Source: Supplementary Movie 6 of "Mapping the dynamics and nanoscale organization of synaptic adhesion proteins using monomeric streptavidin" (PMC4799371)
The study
The authors develop a small, monovalent probe, fluorescent monomeric streptavidin (mSA), which binds proteins carrying a short biotinylated tag (AP), and use it to image synaptic adhesion proteins in cultured hippocampal neurons.

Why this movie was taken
It combines mSA with a GFP nanobody (which also binds BFP) to follow two adhesion partners by single-molecule imaging (uPAINT, sparse labelling of surface molecules). Live neurons, most likely rat, expressing either Homer1c-GFP, AP-neuroligin-1 and biotin ligase, or BFP-neurexin-1β, were grown together for 15 days. Red: neuroligin-1 (postsynaptic; mSA-Atto 594). Green: neurexin-1β (presynaptic, on axons; nanobody-Atto 647N). White/grey: Homer1c-GFP, a postsynaptic marker. Yellow is red-green overlap. Dotted line: contour of a dendrite of a Homer1c-GFP/neuroligin-1 neuron. Red and green were recorded one after the other and superimposed, so dots in one frame were not simultaneous. 50 ms per frame, 20 s in total. No drug treatment is mentioned; no scale is given.

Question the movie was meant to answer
Where are neuroligin-1 and neurexin-1β molecules detected relative to the Homer1c-GFP signal and to each other, and how do they move?

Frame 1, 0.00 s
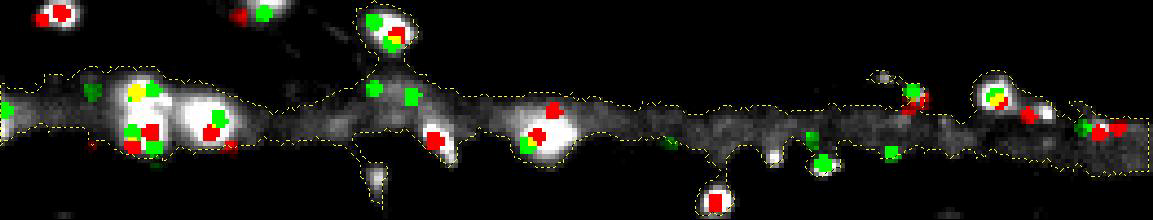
Two cell membranes meet here: the Homer1c-GFP dendrite, and axons from other neurons that are seen only through the neurexin-1β they carry. Neurexin-1β binds neuroligin-1 across a cleft known to be about 20 nm wide, and inside the spine neuroligin-1 can bind PSD-95, part of the scaffold that includes Homer1c. In other work, such adhesion proteins diffuse in the membrane and slow down where partners or scaffold hold them. Sparse labelling of surface molecules tests whether both partners are held at the same contacts. The nanobody should not reach Homer1c-GFP, which is intracellular.

The dendrite already carries mature-looking synapses: Homer1c is concentrated in spine heads and in large patches along the shaft, over a dim, probably cytosolic, pool. Most neuroligin-1 and neurexin-1β detections lie on or beside these patches, and several patches hold both, sometimes overlapping, as expected for apposed membranes. Overlap at this resolution does not prove binding, since the two were recorded in turn.

Other molecules lie outside strong Homer1c. In the close-up, neurexin-1β sits on a weakly labelled protrusion with neuroligin-1 spread toward its base, and another neurexin-1β lies at the shaft edge with little Homer1c. These may be extrasynaptic molecules or weak contacts; one frame cannot show mobility.

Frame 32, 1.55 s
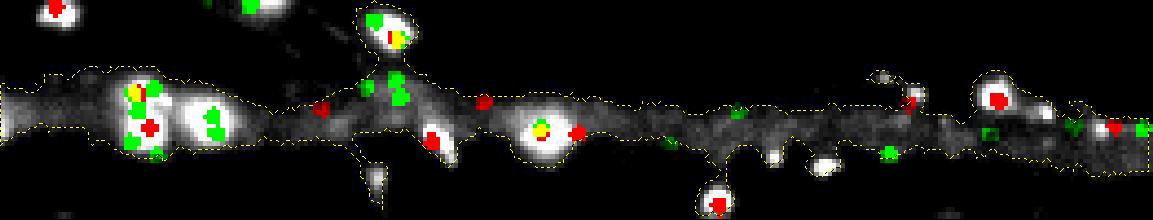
Two behaviours now separate: at several contacts adhesion molecules stay held, while others are detected on the dendrite only briefly. Neuroligin-1 keeps being detected within the same Homer1c-rich spine heads, shifting only slightly, as expected if scaffold, neurexin or both confine it. In the large left-hand patch and the upper spine, neurexin-1β also persists, so both sides of these contacts hold molecules.

Along the weakly labelled shaft, neuroligin-1 appears at changing positions, probably as mobile extrasynaptic molecules, though separate molecules binding probe in turn would look similar. Beneath the branching spine, neurexin-1β is seen at two positions at 0.00 s and three at 1.55 s, so several molecules share this stretch of axon. Where the two proteins lie side by side they share a place rather than meet, because one was recorded after the other.

Strong Homer1c is not required for neurexin-1β to stay put: the molecule at the shaft edge barely moves, favouring an anchored axonal site over free diffusion. Elsewhere, neurexin-1β vanishes from the thin protrusion and from the round spine head nearby while neuroligin-1 remains, through diffusion, bleaching or probe loss. Homer1c appears as one unchanging image, so it cannot show whether the scaffold itself reorganizes.

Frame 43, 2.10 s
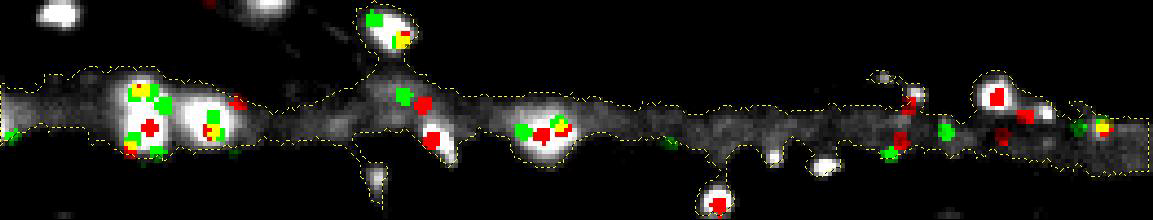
Neurexin-1β moves along an axon toward the small Homer1c cluster at the far right, a place where neuroligin-1 is also found. It approaches in short, uneven steps over about half a second and lies over the cluster by 2.05 s; neuroligin-1 shifts slightly onto the same cluster. If each track is one molecule, this fits membrane diffusion into a contact that holds both proteins, but the records were made in turn, so it is not a meeting. A second neurexin-1β keeps its own place on the cluster's flank throughout.

Established contacts remain occupied. The upper spine keeps both partners, while in the shaft patch beside the large left one, two neurexin-1β sites persist and neuroligin-1 repeatedly appears and disappears over them. In the central patch, neuroligin-1 positions change but stay within Homer1c, suggesting local confinement rather than rigid immobilization.

Beneath the branching spine, one neurexin-1β persists over weak Homer1c, joined by a second at 1.90-2.05 s, and neuroligin-1 appears nearby only at 1.85 and 2.10 s. The shaft-edge neurexin-1β disappears and returns at the same place, suggesting blinking or renewed labelling at an anchored site.

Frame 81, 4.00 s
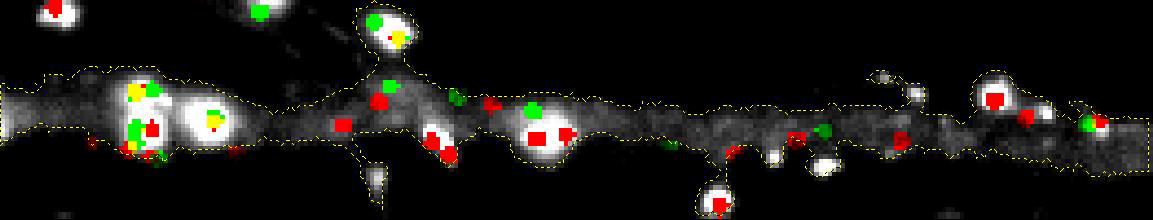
Two neurexin-1β molecules occupy the far-right contact, and only one is retained. The newcomer overlies the Homer1c cluster until about 2.8 s, edges away and is lost by 2.90 s, a stay of roughly 0.8 s. The resident on the cluster's flank keeps its place through 4.00 s, probably through an axonal anchor or a partner we do not see. Neuroligin-1 stays at the cluster, edging toward the resident's side. Bleaching could also have ended the newcomer's track.

Beneath the branching spine, neurexin-1β shifts slightly toward the spine base, then stays there. Its path follows an axon membrane we cannot see, so it is not entering the spine. Other neurexin-1β spots flash beside it. Neuroligin-1 appears here only in scattered single frames, for example at 2.40, 2.85, 3.45 and 4.00 s, as expected for fast extrasynaptic molecules or brief labelling.

In the central patch, neuroligin-1 mostly reappears at two positions within Homer1c, while neurexin-1β returns intermittently toward the edge. On the thin protrusion, neurexin-1β is detected intermittently until 2.85 s, and the neuroligin-1 that had stayed near its base is lost after about 3.4 s.

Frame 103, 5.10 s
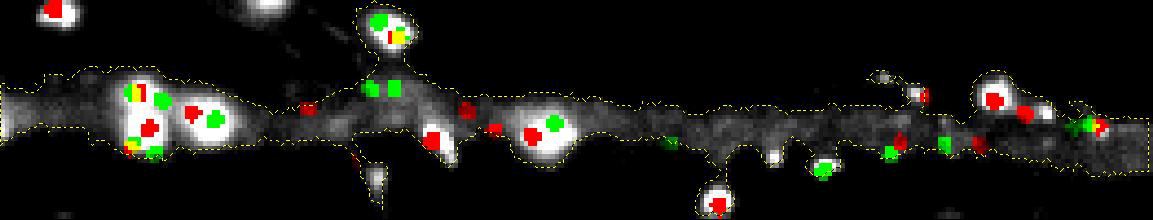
Neuroligin-1 shows two kinds of mobility side by side below the branching spine. One neuroligin-1 stays within the Homer1c cluster throughout, as expected if it is held there. Another is detected in steps along the weakly labelled shaft from 4.40 s until it lies next to that cluster at 4.75 s. It is slightly farther back at 4.85-4.90 s without having been seen to enter, and at 4.95 and 5.10 s detections lie beyond the cluster. This fits a free molecule exploring extrasynaptic membrane and passing a synapse without capture, although gaps mean the track may join different molecules.

Neurexin-1β at this site is again seen as two separate spots at 4.20-4.30 and 5.10 s, so several molecules share this small axonal region. In the central patch, neurexin-1β crosses much of the Homer1c area between 4.10 and 4.30 s and is lost, so the axon membrane over this contact is explored as well as occupied.

In the right half of the large left-hand pair of patches, neurexin-1β stays put while neuroligin-1 comes and goes. Its retention probably involves unlabelled partners or axonal anchoring. Neurexin-1β also returns intermittently to a small lower spine head.

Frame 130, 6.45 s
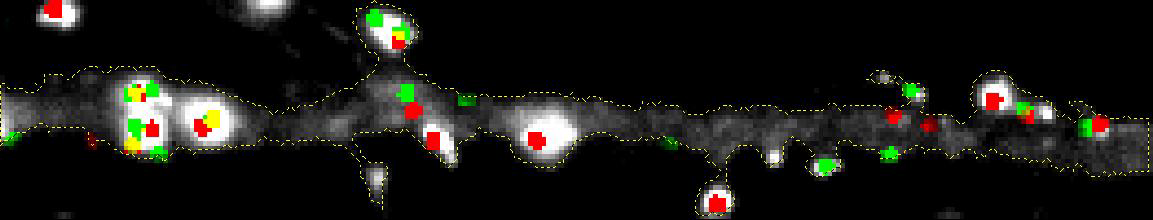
Free neuroligin-1 keeps sampling the shaft while neurexin-1β is confined to a short stretch of axon beneath the branching spine. Neuroligin-1 steps toward the Homer1c cluster between 5.45 and 5.60 s, is detected within the neurexin-1β stretch at 6.20 s, and lies between it and the cluster at 6.45 s. These are places both proteins use, not timed encounters, and the long jumps between detections probably involve several molecules. Neurexin-1β is missing at 5.25-5.35 s and shows two spots at 5.65 s and again around 6.20 s, supporting more than one molecule here.

In the right half of the large left-hand pair, neuroligin-1 is detected in many frames at changing positions within Homer1c, sometimes two at once, around a neurexin-1β that hardly moves. The axonal molecule therefore looks anchored, while neuroligin-1 samples the facing membrane.

Beside the round spine head on the right, neurexin-1β appears at 5.80 s, shifts toward the spine and, after a gap, overlies at 6.45 s the spot where neuroligin-1 has been detected since the start. Axonal diffusion or successive molecules could produce this, and so short a stay does not show trapping. In the upper spine, both partners persist.

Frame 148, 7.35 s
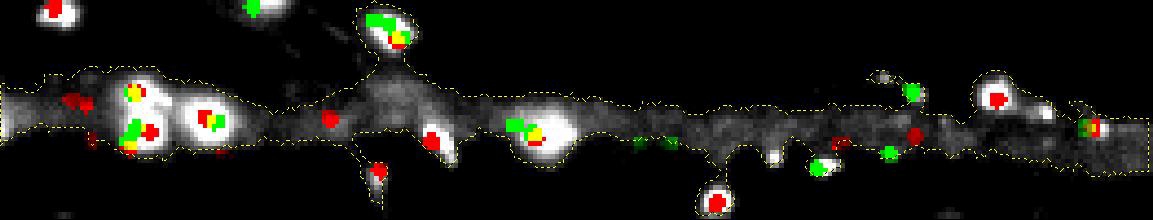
Neurexin-1β empties from the weakly labelled membrane beneath the branching spine, while contacts on Homer1c stay occupied. Two neurexin-1β spots are detected together there from 6.65 to 6.90 s, then one, then none after 7.10 s, so this axonal site has at least two molecules but no visible long-term hold on them; bleaching or probe loss could also empty it. Neuroligin-1 is last seen near this stretch at 6.50 s, apart from isolated frames.

Beside the round spine on the right, neurexin-1β overlies the neuroligin-1 spot at 6.50-6.55 s, is away from it at 6.60 s and is then undetected. Neuroligin-1 keeps that spot apart from single missed frames, including 7.35 s, so something other than this passing neurexin-1β probably holds it. At the far-right cluster, neuroligin-1 shifts toward the resident neurexin-1β's site, so the two positions overlap more; this supports a shared contact, not proven binding.

In the central patch, neurexin-1β reappears at the edge at 7.20 s. By 7.35 s a second spot overlies neuroligin-1, so more than one axonal molecule probably explores this contact. Neuroligin-1 lingers near the base of the lower round spine without visibly entering, and another is newly detected in the thin spine's head, by an unseen route or through fresh labelling.

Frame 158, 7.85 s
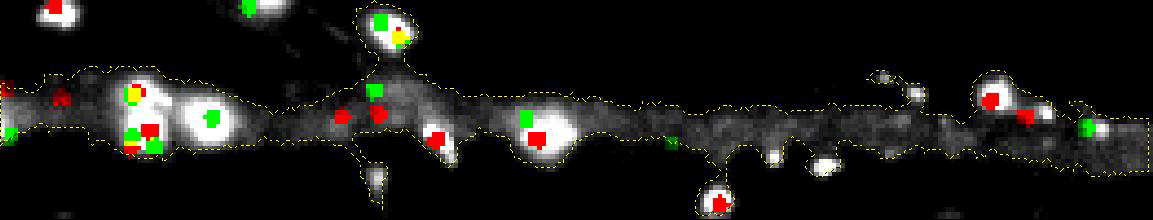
Neurexin-1β is detected again beneath the branching spine from 7.40 s, so its absence just before was temporary. Two spots are present at 7.75 s, and one remains at 7.85 s, shifted along the shaft. The axon membrane here seems to be revisited or relabelled rather than permanently occupied. Neuroligin-1 shifts back and forth on the nearby shaft, and by 7.85 s two are present, as expected for mobile extrasynaptic molecules or fresh labelling.

At the far-right cluster, neuroligin-1 moves across the resident neurexin-1β's site to its outer side by 7.50 s, stays there until 7.60 s, then is undetected, while neurexin-1β does not move. Neuroligin-1 therefore looks loosely confined around this contact, and neurexin-1β may have its own axonal anchor; bleaching or probe loss could also remove neuroligin-1.

Beside the round spine on the right, neuroligin-1 is back by 7.40 s at the same spot after a single missed frame. Such a long hold over weak Homer1c suggests local confinement that does not need a large scaffold. Neuroligin-1 in the thin spine lasts only one frame. The upper spine and large left-hand patches still hold both partners, with neuroligin-1 in the right half mostly at the rim.

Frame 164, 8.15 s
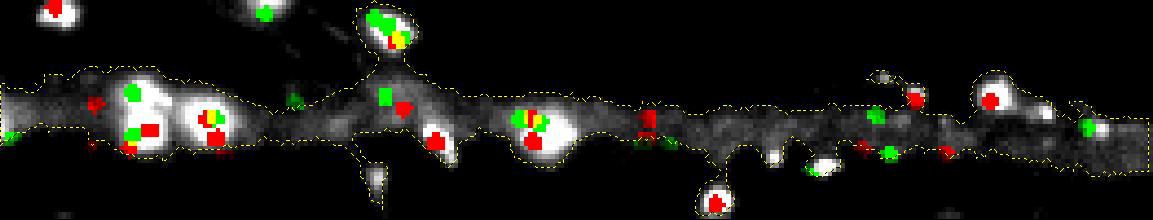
Neurexin-1β and neuroligin-1 both sample the edge of the central Homer1c patch while detections beneath the branching spine keep turning over. At the patch edge, neuroligin-1 is detected at the neurexin-1β site at 7.90-7.95 s, is lost at 8.00 s and is back by 8.05 s, while another neuroligin-1 stays nearby in the patch. This fits repeated sampling of a confined place, though new molecules could be binding probe.

Beneath the branching spine, two neurexin-1β and three neuroligin-1 at 7.90 s give way to one neuroligin-1 at 7.95 s. Neuroligin-1 is then detected on alternating sides of this stretch from 8.05 to 8.15 s. Such jumps within 50 ms suggest fast diffusion or different molecules, not a held one.

Held sites also differ in how long they last. At the far-right cluster, neurexin-1β stays put without detected neuroligin-1, supporting an axonal anchor or an unlabelled partner. Beside the round spine on the right, the neuroligin-1 detected at one spot since the start is missing from 8.10 s, through release, bleaching or probe loss. In the right half of the large left-hand pair, neuroligin-1 overlies the persistent neurexin-1β only at 7.95 and 8.15 s, and otherwise is absent or at the patch rim.

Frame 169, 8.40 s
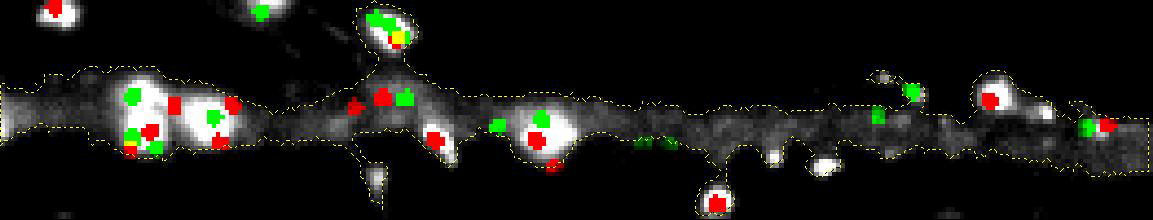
Beneath the branching spine, neuroligin-1 briefly slows over the stretch of shaft where neurexin-1β is also found. Its detections stay within a small area from 8.15 to 8.30 s; by 8.35 s neuroligin-1 is on the far flank, with a second one farther along. Transient confinement at a place both proteins use is plausible, but fresh labelling or chance fits too.

At the far-right cluster, neuroligin-1 is detected again from 8.20 s on the outer side of the stationary neurexin-1β, where it was last seen, and drifts slightly outward. At 8.40 s neuroligin-1 is instead over Homer1c on the opposite side, a jump that suggests a second molecule. The contact remains accessible to neuroligin-1, while neurexin-1β's steadiness favours an axonal hold.

In the left half of the large pair, neuroligin-1 is detected at the fixed upper neurexin-1β site at 8.20, 8.30 and 8.35 s only, through rapid sampling or blinking. In the central patch, one neuroligin-1 stays put while the one at the edge disappears after 8.25 s; neurexin-1β remains. Molecules at one contact thus differ in persistence.

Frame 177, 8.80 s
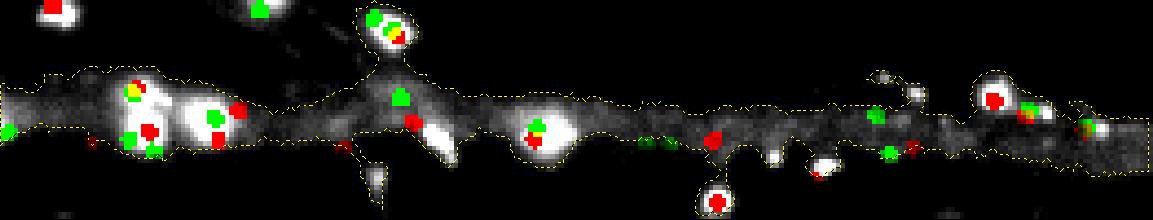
Neuroligin-1 lingers beneath the branching spine, then is detected closer to the Homer1c cluster. From 8.45 to 8.65 s it keeps to the stretch where neurexin-1β is also found, with a missed frame at 8.60 s; by 8.80 s it lies beside the cluster, while neurexin-1β stays near its original site. Brief confinement followed by diffusion fits, but gaps leave molecular identity uncertain. Three neurexin-1β spots are present at 8.55 s, as at 1.55 s, so this axonal stretch repeatedly carries several molecules.

The long-detected neuroligin-1 inside that cluster is missing from 8.75 s. It and the approaching neuroligin-1 were both visible at 8.65 s, so bleaching, blinking or probe loss explains this more simply than escape.

In the left half of the large pair, neuroligin-1 is detected at the upper neurexin-1β site in nearly every frame from 8.50 s, favouring local retention with intermittent detection. Beside the round spine on the right, neuroligin-1 returns at 8.50 s to the spot it held before, and neurexin-1β is detected next to it at 8.55-8.65 s and again at 8.80 s. A retained dendritic site that is labelled again explains this better than a new contact.

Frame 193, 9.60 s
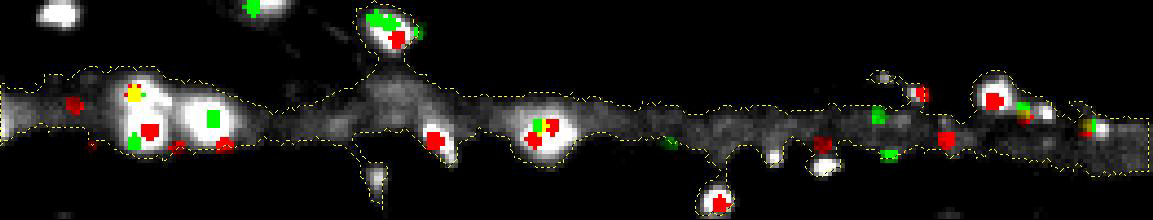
Neuroligin-1 is held again in the Homer1c cluster below the branching spine, while the shaft beside it empties. Neuroligin-1 is back in this cluster by 8.85 s and stays. At 9.05-9.10 s another is also visible just outside, so at least two molecules are present, and the earlier loss fits blinking or relabelling better than escape. The neighbouring neurexin-1β persists to 9.25 s, with two spots at 9.15-9.20 s, then appears only in single frames nearer the spine neck. Shaft neuroligin-1 is also undetected after 9.25 s, but the separate records make this no evidence of paired departure.

At the thin lower spine, neuroligin-1 appears at the base, near the head at 8.90-8.95 s, and at the base again before disappearing. This fits exploration of the neck without capture, if it is one molecule.

Beside the round spine on the right, neurexin-1β shifts slightly and then holds one place from 9.15 s, while neuroligin-1 flickers at its own fixed spot until it is steadier from 9.45 s, as expected for blinking or relabelling at a retained site. At the far-right cluster, neuroligin-1 moves from the neurexin-1β side to the cluster centre by 9.30 s and back by 9.60 s, so it is confined but not fixed.

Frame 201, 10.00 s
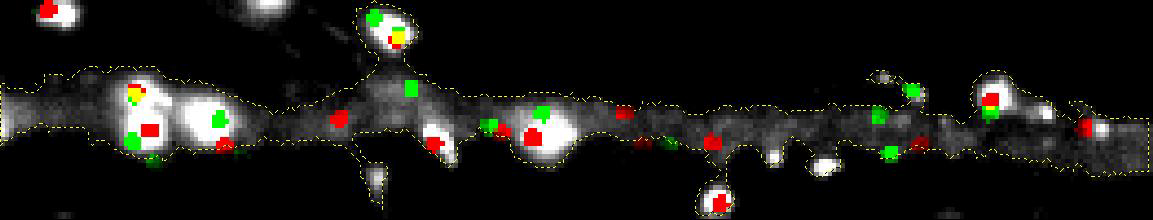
Neurexin-1β shifts from beside the round spine on the right to the edge of its Homer1c-rich head. It is detected progressively closer from 9.75 s, lies at the head edge by 9.85 s, and stays along that edge to 10.00 s, next to the place where neuroligin-1 is held. If this is one molecule, its axon membrane spans both places, and the place beside the spine did not retain it. Trapping at the head remains unproven after so short a stay.

At the far-right cluster, neurexin-1β is undetected from 9.85 s after occupying nearly the same flank since the start, while neuroligin-1 stays nearby. A stay of almost ten seconds implies an axonal hold or repeated labelling at one site, and release, bleaching or probe loss could end it. In the upper spine, by contrast, both proteins keep overlapping positions from 9.65 s onward, favouring local retention of both.

In the shaft cluster below the upper spine, neuroligin-1 is missing at 9.95 s just as one appears outside, then is back by 10.00 s. This could be a brief escape and return, or blinking plus a passing molecule. Neurexin-1β also reappears intermittently near that spine's base.

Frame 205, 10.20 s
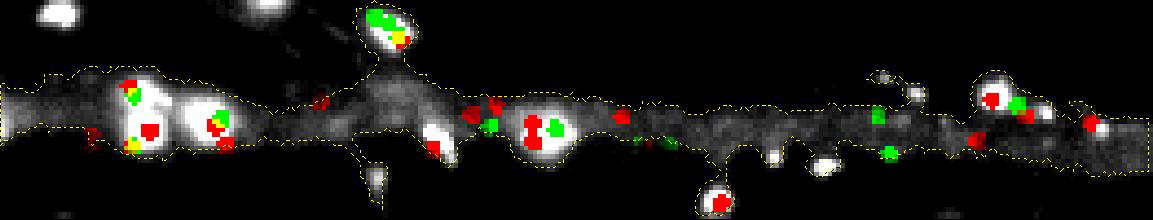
Neurexin-1β drifts away from the round spine head on the right, so this stay was a passing visit, not trapping. Its detections step off the head edge from 10.10 s and by 10.20 s lie between this head and the small Homer1c cluster next to it, beside the spot where neuroligin-1 is intermittently detected. The neuroligin-1 in the head stays, as expected if the scaffold or another partner holds it.

In the right half of the large left-hand pair, neuroligin-1 appears inside Homer1c at 10.05 s, then shifts to the persistent neurexin-1β's site and still overlies part of it at 10.20 s, sampling a contact where the axonal molecule hardly moves. In the central patch, neurexin-1β shifts inward within Homer1c by 10.20 s, and a second neuroligin-1 is detected near the edge from 10.15 s. The upper spine shows up to three neurexin-1β positions, one of them over neuroligin-1, so several axonal molecules share this contact.

At that spine's base, neurexin-1β switches sides twice and is lost by 10.20 s, suggesting fast diffusion or different molecules in weak-Homer1c membrane.

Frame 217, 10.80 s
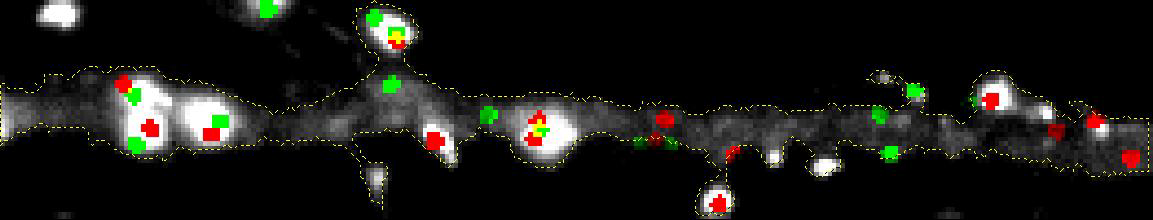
Neuroligin-1 explores the shaft between the central patch and the lower round spine without settling, while neurexin-1β stays at two sites along the shaft edge. Neuroligin-1 passes close to the site nearer the spine at 10.40-10.60 s, then lies elsewhere on the shaft, so nothing at this site visibly slows it for long. Another appears intermittently at the spine base but is not seen to enter, while neuroligin-1 already in the head remains. The two neurexin-1β sites are probably axon-anchored, or repeatedly relabelled.

Beside the round spine on the right, neurexin-1β returns to the head edge at 10.60 s, then shifts to the opposite flank and is detected there until about 10.80 s. The head edge is thus revisited, still without visible trapping.

On the thin protrusion, neurexin-1β now persists from 10.30 s, though neuroligin-1 lies beside its site only at 10.30 and 10.60 s, so the hold on neurexin-1β does not seem to depend on a labelled neuroligin-1. At the far-right cluster, neuroligin-1 remains without detected neurexin-1β, probably held by scaffold or an unlabelled partner.

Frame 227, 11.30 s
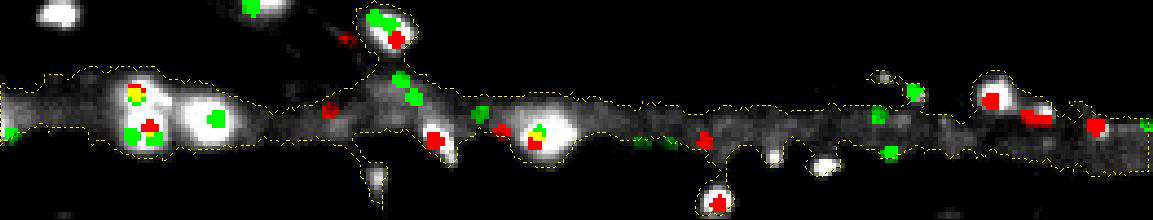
Neuroligin-1 is exploring and returning to small Homer1c clusters at the right end of the dendrite. At the far-right cluster it steps off toward the neighbouring shaft edge by 10.90 s, lingers there until 11.05 s, then moves back and covers much of the cluster by 11.30 s. No neurexin-1β is detected at the cluster, so loose scaffold confinement is plausible, as are unlabelled partners. Another neuroligin-1 deeper in the shaft holds position until 11.00 s, then is detected closer to the opposite shaft edge and lost, as expected for a molecule released from a brief hold, or for successive ones.

A second neuroligin-1 appears at the small cluster next to the round spine at 11.10 s and still lies beside the first at 11.30 s. Arrival at a small postsynaptic site or fresh labelling would look the same.

Neurexin-1β persists on the thin protrusion and at the two nearby shaft sites, with neuroligin-1 beside it only at 10.85 s on the protrusion, favouring axonal anchoring or unlabelled partners. In the right half of the large pair, neuroligin-1 overlies the steady neurexin-1β only at 10.95 and 11.10 s, whereas in the left half both proteins repeatedly occupy two shared sites.

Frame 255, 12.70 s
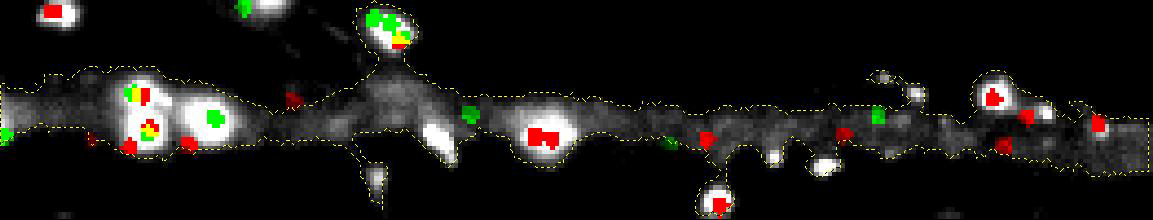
Neuroligin-1 is confined on weakly labelled shaft between the cluster below the upper spine and the central patch, then is lost. It keeps almost the same place from 11.50 to 12.10 s and stays near it until 12.40 s. Neurexin-1β uses the same place, but its record shows an excursion toward the upper spine at 11.70-11.80 s and a stepwise return by 12.00 s. A small adhesion without strong Homer1c, or independent local confinement, could explain this shared site. Neuroligin-1 at the central patch rim at 12.45 s need not be the departed molecule, since one was already there at 11.75 s alongside it.

In the cluster below the upper spine, neuroligin-1 is missing at 12.00 s, appears at two positions at 12.25 s, and is gone by 12.70 s, so occupancy reflects at least two molecules with intermittent detection. The upper spine keeps both partners at overlapping positions.

On the thin protrusion, neuroligin-1 stays near the base from 11.40 to 12.20 s and neurexin-1β is steadily detected until 12.45 s. Beside the round spine on the right, neuroligin-1 occupies the small cluster until about 12.6 s while the older spot next to it flickers; by 12.70 s only the older spot remains, so no accumulation develops.

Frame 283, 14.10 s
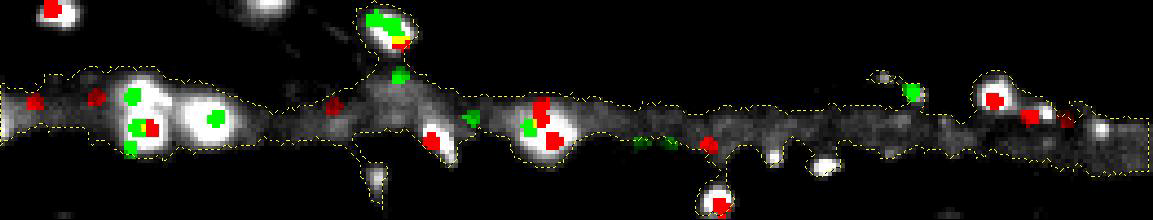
Several neurexin-1β molecules explore the axon membrane over the upper spine's base, without a lasting neuroligin-1 site beside them. Two are present at once on opposite flanks at 13.40 and 13.85 s, which supports different molecules over a single fast one switching sides. By 14.10 s one spot has stepped from the flank to just below the neck, as expected for diffusion, though new labelling is possible. Neuroligin-1 appears here only in scattered single frames.

Contacts on Homer1c behave differently. The upper spine keeps both partners at overlapping positions, and neuroligin-1 is back in the cluster below it from 12.90 s and barely moves, as expected if scaffold holds it. In the right half of the large pair, neuroligin-1 repeatedly visits the steady neurexin-1β's site or lies at the rim.

At the far-right cluster, however, neuroligin-1 steps off at 13.05-13.25 s, is back at 13.45-13.60 s, and by 13.90 s lies on the outer side again, so confinement there is loose. Weak Homer1c does not always mean loose: neuroligin-1 keeps one place at the lower round spine's base through most of this interval, and neurexin-1β beside the central patch stays put while neuroligin-1 passes at 12.85-13.15 s.

